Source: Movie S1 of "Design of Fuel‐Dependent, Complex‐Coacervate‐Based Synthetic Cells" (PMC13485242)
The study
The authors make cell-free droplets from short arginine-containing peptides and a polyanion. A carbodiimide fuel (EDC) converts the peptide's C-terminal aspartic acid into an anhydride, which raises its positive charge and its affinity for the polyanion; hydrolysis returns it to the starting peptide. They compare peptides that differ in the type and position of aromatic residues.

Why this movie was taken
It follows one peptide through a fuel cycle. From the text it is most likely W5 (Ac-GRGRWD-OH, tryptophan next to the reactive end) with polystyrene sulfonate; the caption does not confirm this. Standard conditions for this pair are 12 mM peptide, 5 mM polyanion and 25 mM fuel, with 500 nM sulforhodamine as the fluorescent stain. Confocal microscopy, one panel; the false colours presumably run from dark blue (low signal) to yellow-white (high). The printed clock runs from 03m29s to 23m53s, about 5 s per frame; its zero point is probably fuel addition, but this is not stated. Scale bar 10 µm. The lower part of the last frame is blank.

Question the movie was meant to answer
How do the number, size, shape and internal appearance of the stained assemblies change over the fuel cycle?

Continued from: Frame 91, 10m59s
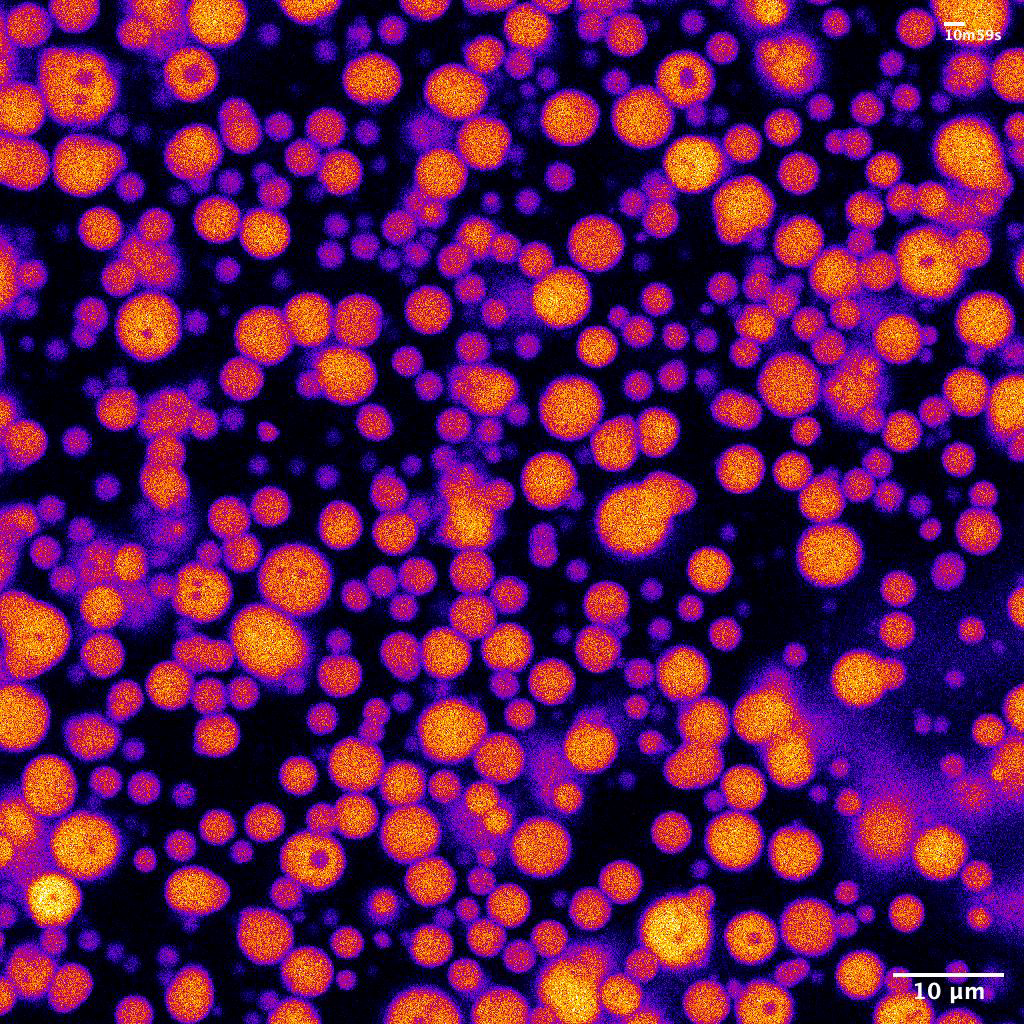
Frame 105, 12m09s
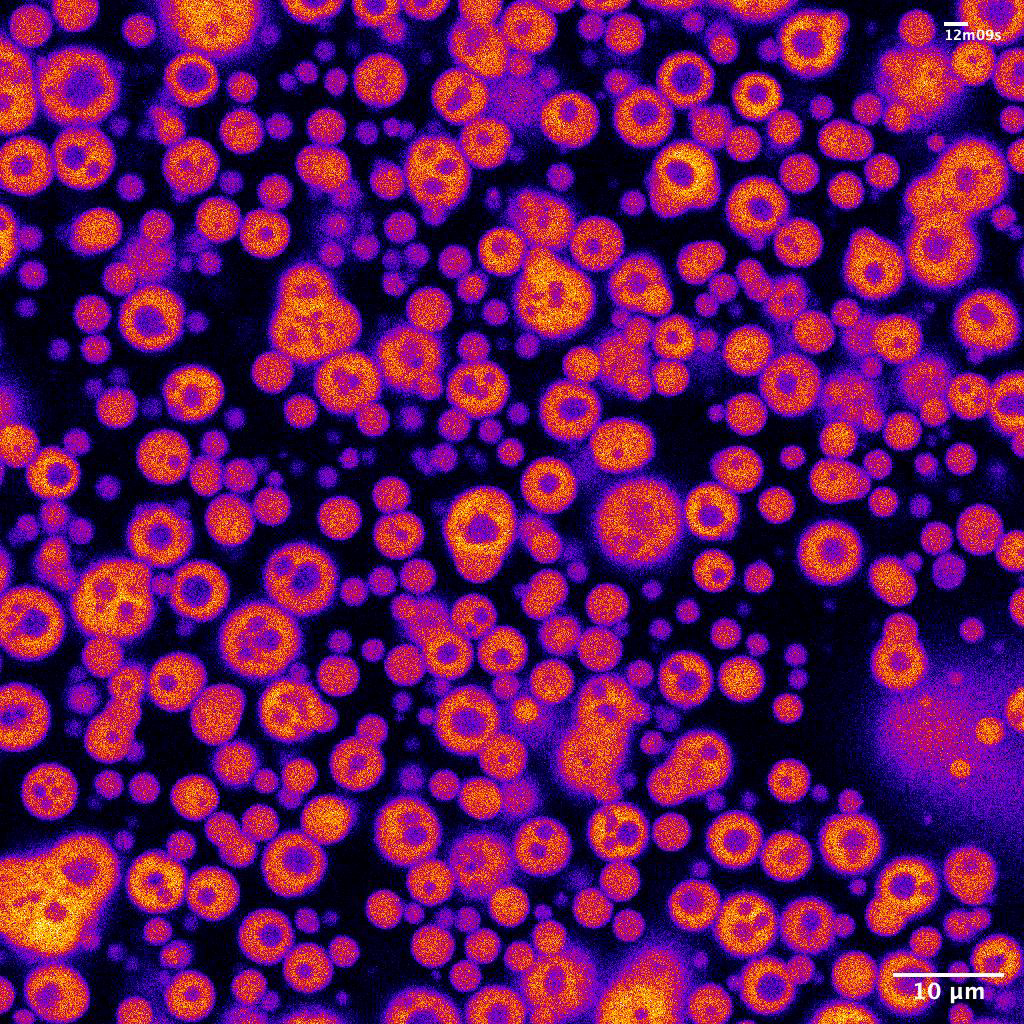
The wider coacervate drops are now hollowing out almost together, so internal phase separation has spread across the population. A 5.6 µm drop that stays in place and still looks uniform at 11m24s shows a faint cavity by 11m34s and a 2 µm one by 12m09s, while its outer width barely changes. Isolated resident drops doing this make trapping during fusion a minor route at most. Cavities also coalesce: a 7 µm drop with several spots now has one central hole about 3 µm wide.

About 90% of drops 4.5 to 6 µm wide now have cavities, a third of those between 3.5 and 4.5 µm, and none below. This size dependence supports hydrolysis lowering peptide–polyanion affinity while small drops lose released material quickly and large ones cannot. A related carbodiimide-driven coacervate also hollows as fuel runs low, wider drops first, which its authors attribute to a core starved of activated peptide (PMC10582082). The dense phase has become more fluid: fused bodies now round off in about 6 s per micrometre, roughly twice as fast as before 10 minutes, as weaker binding would predict. Small uniform drops have hardly changed width, so net dissolution is not yet evident.

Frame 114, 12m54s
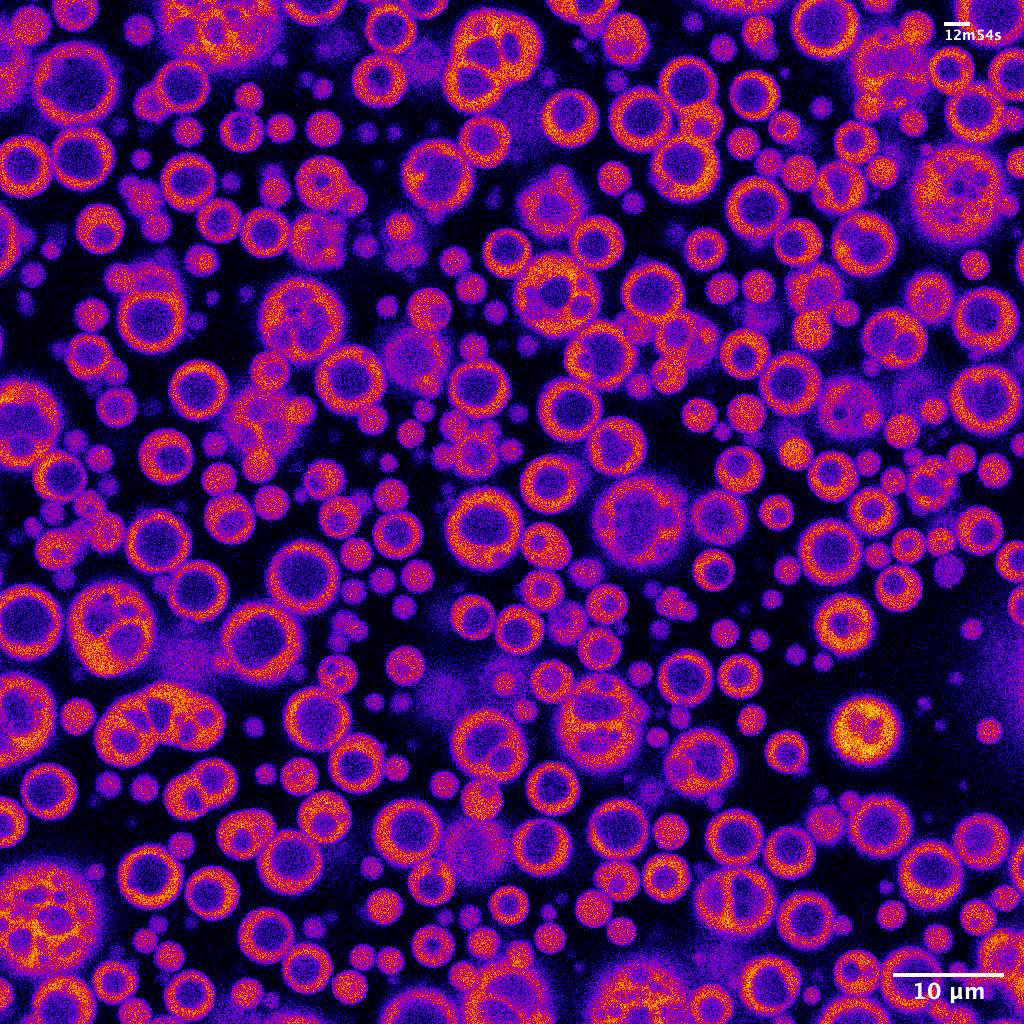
Internal phase separation is accelerating, turning most of the wider coacervate drops into hollow shells. A resident drop about 6.5 µm across held two or three small spots at 12m09s. It now has one cavity about 4 µm wide, yet its outer width has barely changed, so dilute volume grows inside at the dense phase's expense. Most drops 3.5 to 4.5 µm wide are now hollow too, while smaller ones mostly stay uniform. This falling size threshold fits affinity declining as fuel runs down, though the movie does not measure activation.

The first net loss also shows. Small uniform drops about 2 µm wide, which held their size until about 12m09s, have lost roughly a tenth of their width, or about 30% of their volume. With no cavity to empty, they are probably releasing peptide and polyanion straight to solution, although a small focus shift could add to the effect. The shells remain liquid: two adjacent drops fuse into one body about 7 µm wide, but a dense wall still divides its cavities. Larger fused bodies look foamy, so outer rounding outpaces cavity merging. A bright drop about 6 µm wide arriving by 12m49s has only small spots, so hollowing is not perfectly synchronous, unless this section misses its middle.

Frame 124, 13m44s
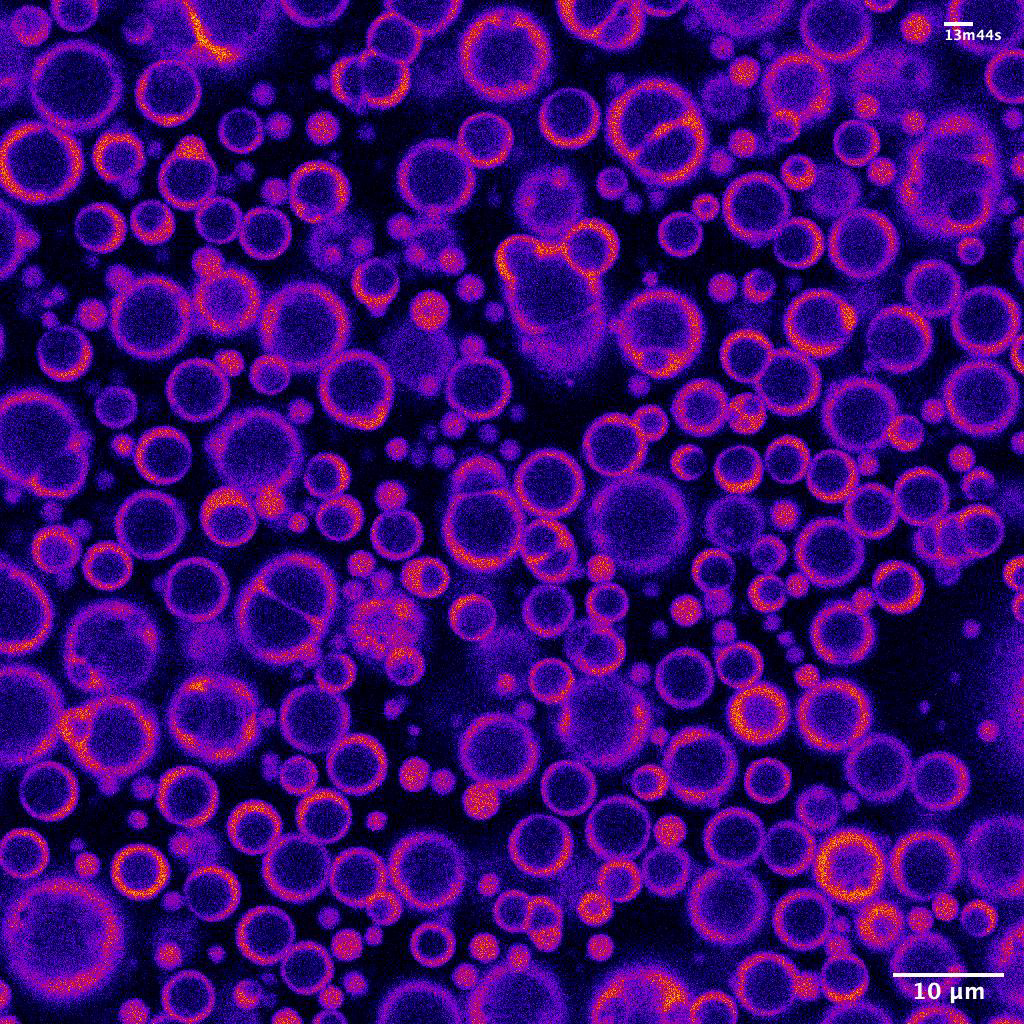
The coacervates are becoming thin-walled liquid shells as the dilute phase keeps growing inside. Resident hollow drops have lost wall thickness while many widen by roughly 5 to 10%, so they are now slightly swelling as well as reorganising internally. Swelling with vacuole growth is also reported for related peptide–RNA coacervates and ascribed to water uptake (PMC7560875). Hydrolysis probably weakens the peptide–polyanion contacts further, letting water accumulate faster than dilute phase escapes. Small solid drops stay fairly bright but keep narrowing, by about 15% in 50 s, so dense phase is being lost to solution as well as spread into thinner walls. The gaps between drops have also brightened since 12m09s, as released dye would cause, although haze from drops outside the plane could contribute.

Internal walls are now failing quickly. The foamy body about 11 µm wide clears to one cavity between about 13m09s and 13m34s, and a divided 7 µm body loses its partition by 13m09s. Fusion makes new ones: two neighbouring shells have joined around a thin straight septum, probably dense phase still draining. The bright 6 µm arrival hollowed within about 35 s, so it was probably just delayed, although settling through focus could contribute. Some drops near 2.5 µm now show cavities, but no shell has clearly burst.

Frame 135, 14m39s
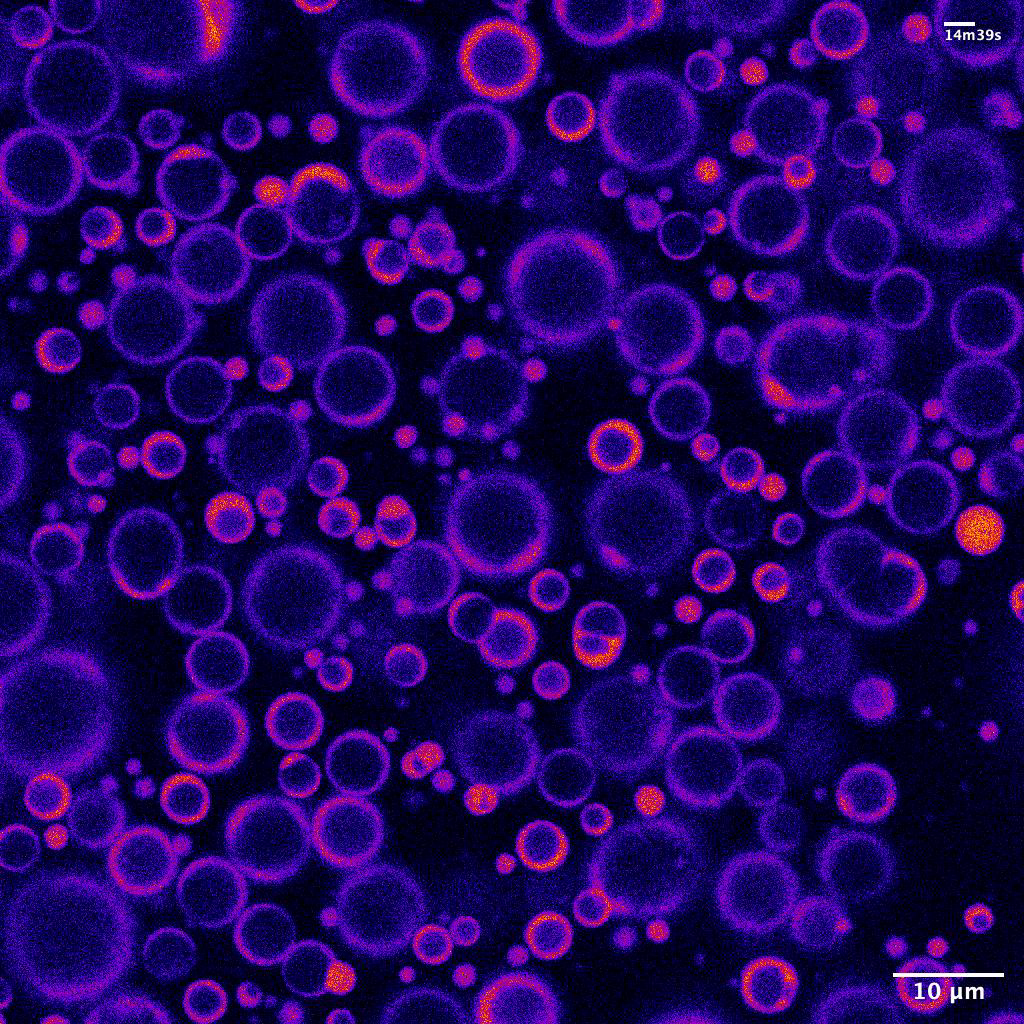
Some shells now vent their cavities and collapse back into compact drops, the first clear release of trapped dilute phase. A resident shell about 5.5 µm wide at 14m09s is narrower and thick-walled by 14m19s and solid at about 4.5 µm by 14m29s, as expected if its wall ruptured and the liquid dense phase pulled the gap shut. Others vent partially: a shell about 8 µm wide abruptly narrows to 7 µm with a brighter, thicker wall but keeps a cavity. In a related carbodiimide-fuelled coacervate, shells whose walls grow too thin likewise expel their interior and collapse (PMC10582082). A bright thick-walled shell meanwhile widens and thins, so vented drops may refill while hydrolysis continues.

Fusion also speeds up: the multi-lobed central body rounds to about 10 µm within 20 s, and a septum nearby is gone by 13m54s. Small solid drops go on narrowing at nearly constant brightness, so net loss continues and defocus alone does not explain it. Several thin shells fade to haze without shrinking, probably leaving focus, though dissolution is possible; fusion and these losses leave fewer, larger shells.

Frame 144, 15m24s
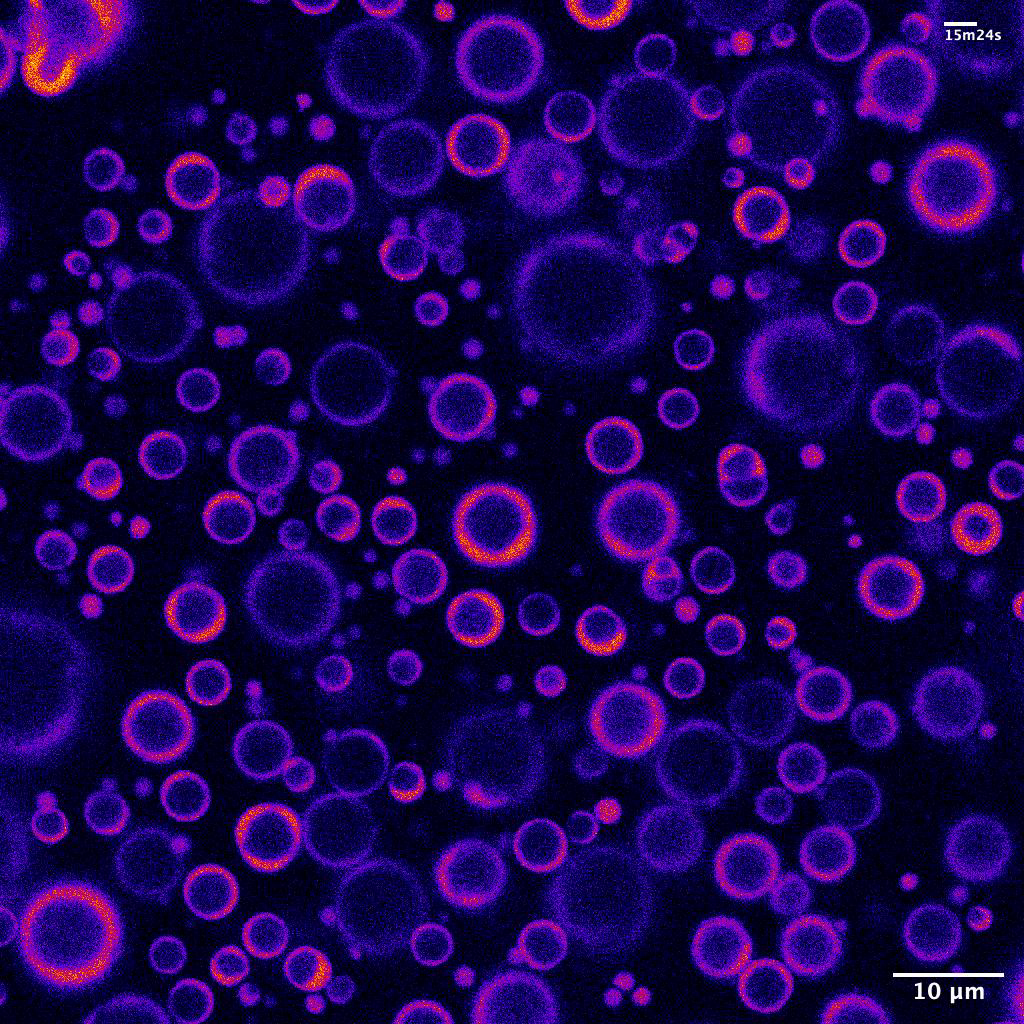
Venting has spread across the population, and shells now appear to cycle between swelling, partial collapse and refilling. The large shell near the lower-left corner drops from about 12 to 9 µm between 14m49s and 14m59s, losing roughly half its enclosed volume as its wall thickens and brightens. At least four others contract similarly, including one beside the field's centre (9 to 7.5 µm). A change of focus would not readily concentrate the wall signal this way. Probably a pore opens, dilute phase escapes, and the liquid wall reseals before emptying.

Refilling now has direct support: the drop about 4.5 µm wide that looked solid at 14m39s shows small cavities by 15m09s and a central one by 15m24s. Another thick-walled shell widens as its wall thins. Hydrolysis therefore probably keeps generating dilute phase inside vented drops.

Thin walls also let fusion outpace earlier coalescence: two neighbouring large shells, separate at 15m09s, form a peanut by 15m19s and a nearly round shell, about 12.5 µm wide, five seconds later.

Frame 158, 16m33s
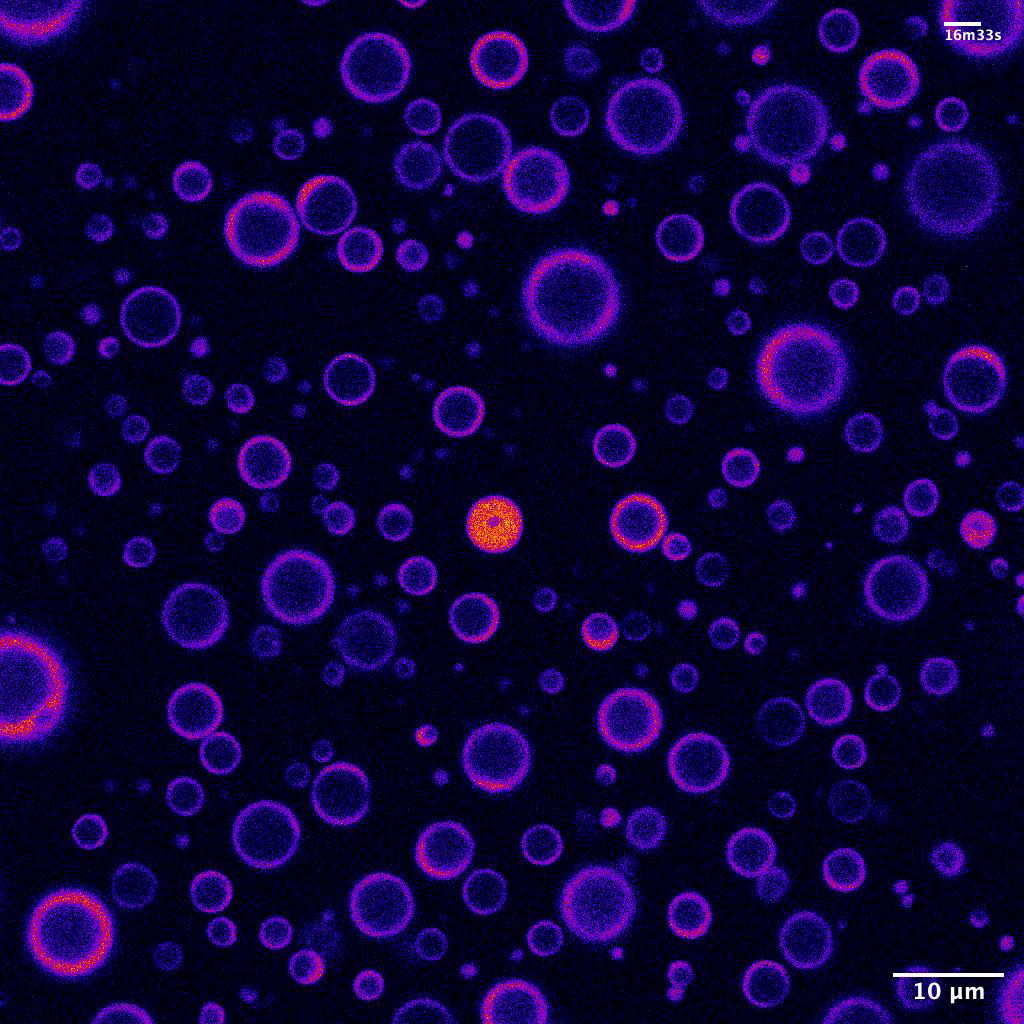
The shells now repeat cycles of filling and venting while the population shrinks. The large shell near the lower-left corner, which vented before 14m59s, thins again and then contracts from about 9 to 7.5 µm between 16m09s and 16m23s, so the same wall reseals and fails more than once. The pale 12 µm shell above the field's centre becomes a bright, thick-walled one about 8 µm wide by 15m49s, then widens again as its wall thins. The central 7.5 µm shell nearly empties into a bright 5 µm drop with a 1 µm cavity.

Net loss, first seen in the small solid drops, now reaches the shells: many end narrower without brightening, some nearly faded, and the gaps between them widen, so the earlier trend toward fewer, larger shells has reversed in size. Small drops meanwhile lose about a quarter of their width and nearly half their peak signal in 70 s. As fuel runs low, hydrolysis probably both drives water into cavities and returns peptide and polyanion to solution, although bleaching or focus may add to the fading of individual drops.

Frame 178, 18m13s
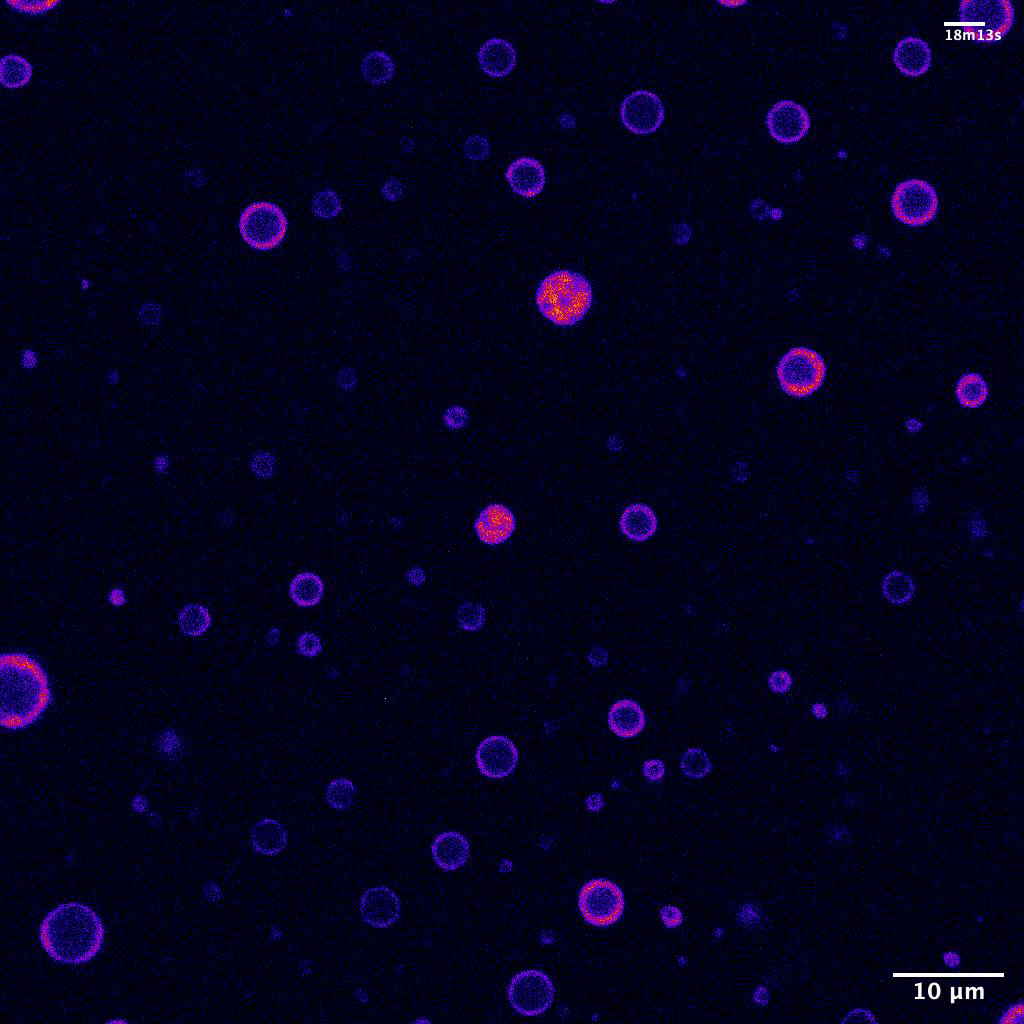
Net dissolution now dominates, while surviving shells keep filling and venting. The clearest evidence is the bright, almost cavity-free drop at the field's centre: with little dilute phase to expel, it shrinks from about 5 to 3.5 µm, losing roughly two-thirds of its volume. Most small drops fade out where they sit and many larger shells shrink, leaving a sparse population. Neither bleaching nor venting alone explains this combination. Hydrolysis has probably lowered activated peptide below what the condensed phase needs, so peptide and polyanion return to solution, with thin walls and small drops exhausted first.

The dense phase remains liquid. The 9 µm shell above the centre contracts in stages into a nearly solid 5.5 µm drop by 17m08s, then develops several new spots instead of one large cavity. The shell just right of centre vents, widens by 17m58s and contracts again by 18m13s, a cycle of roughly 35 s. Each refill now starts from less wall material, so successive shells are smaller.

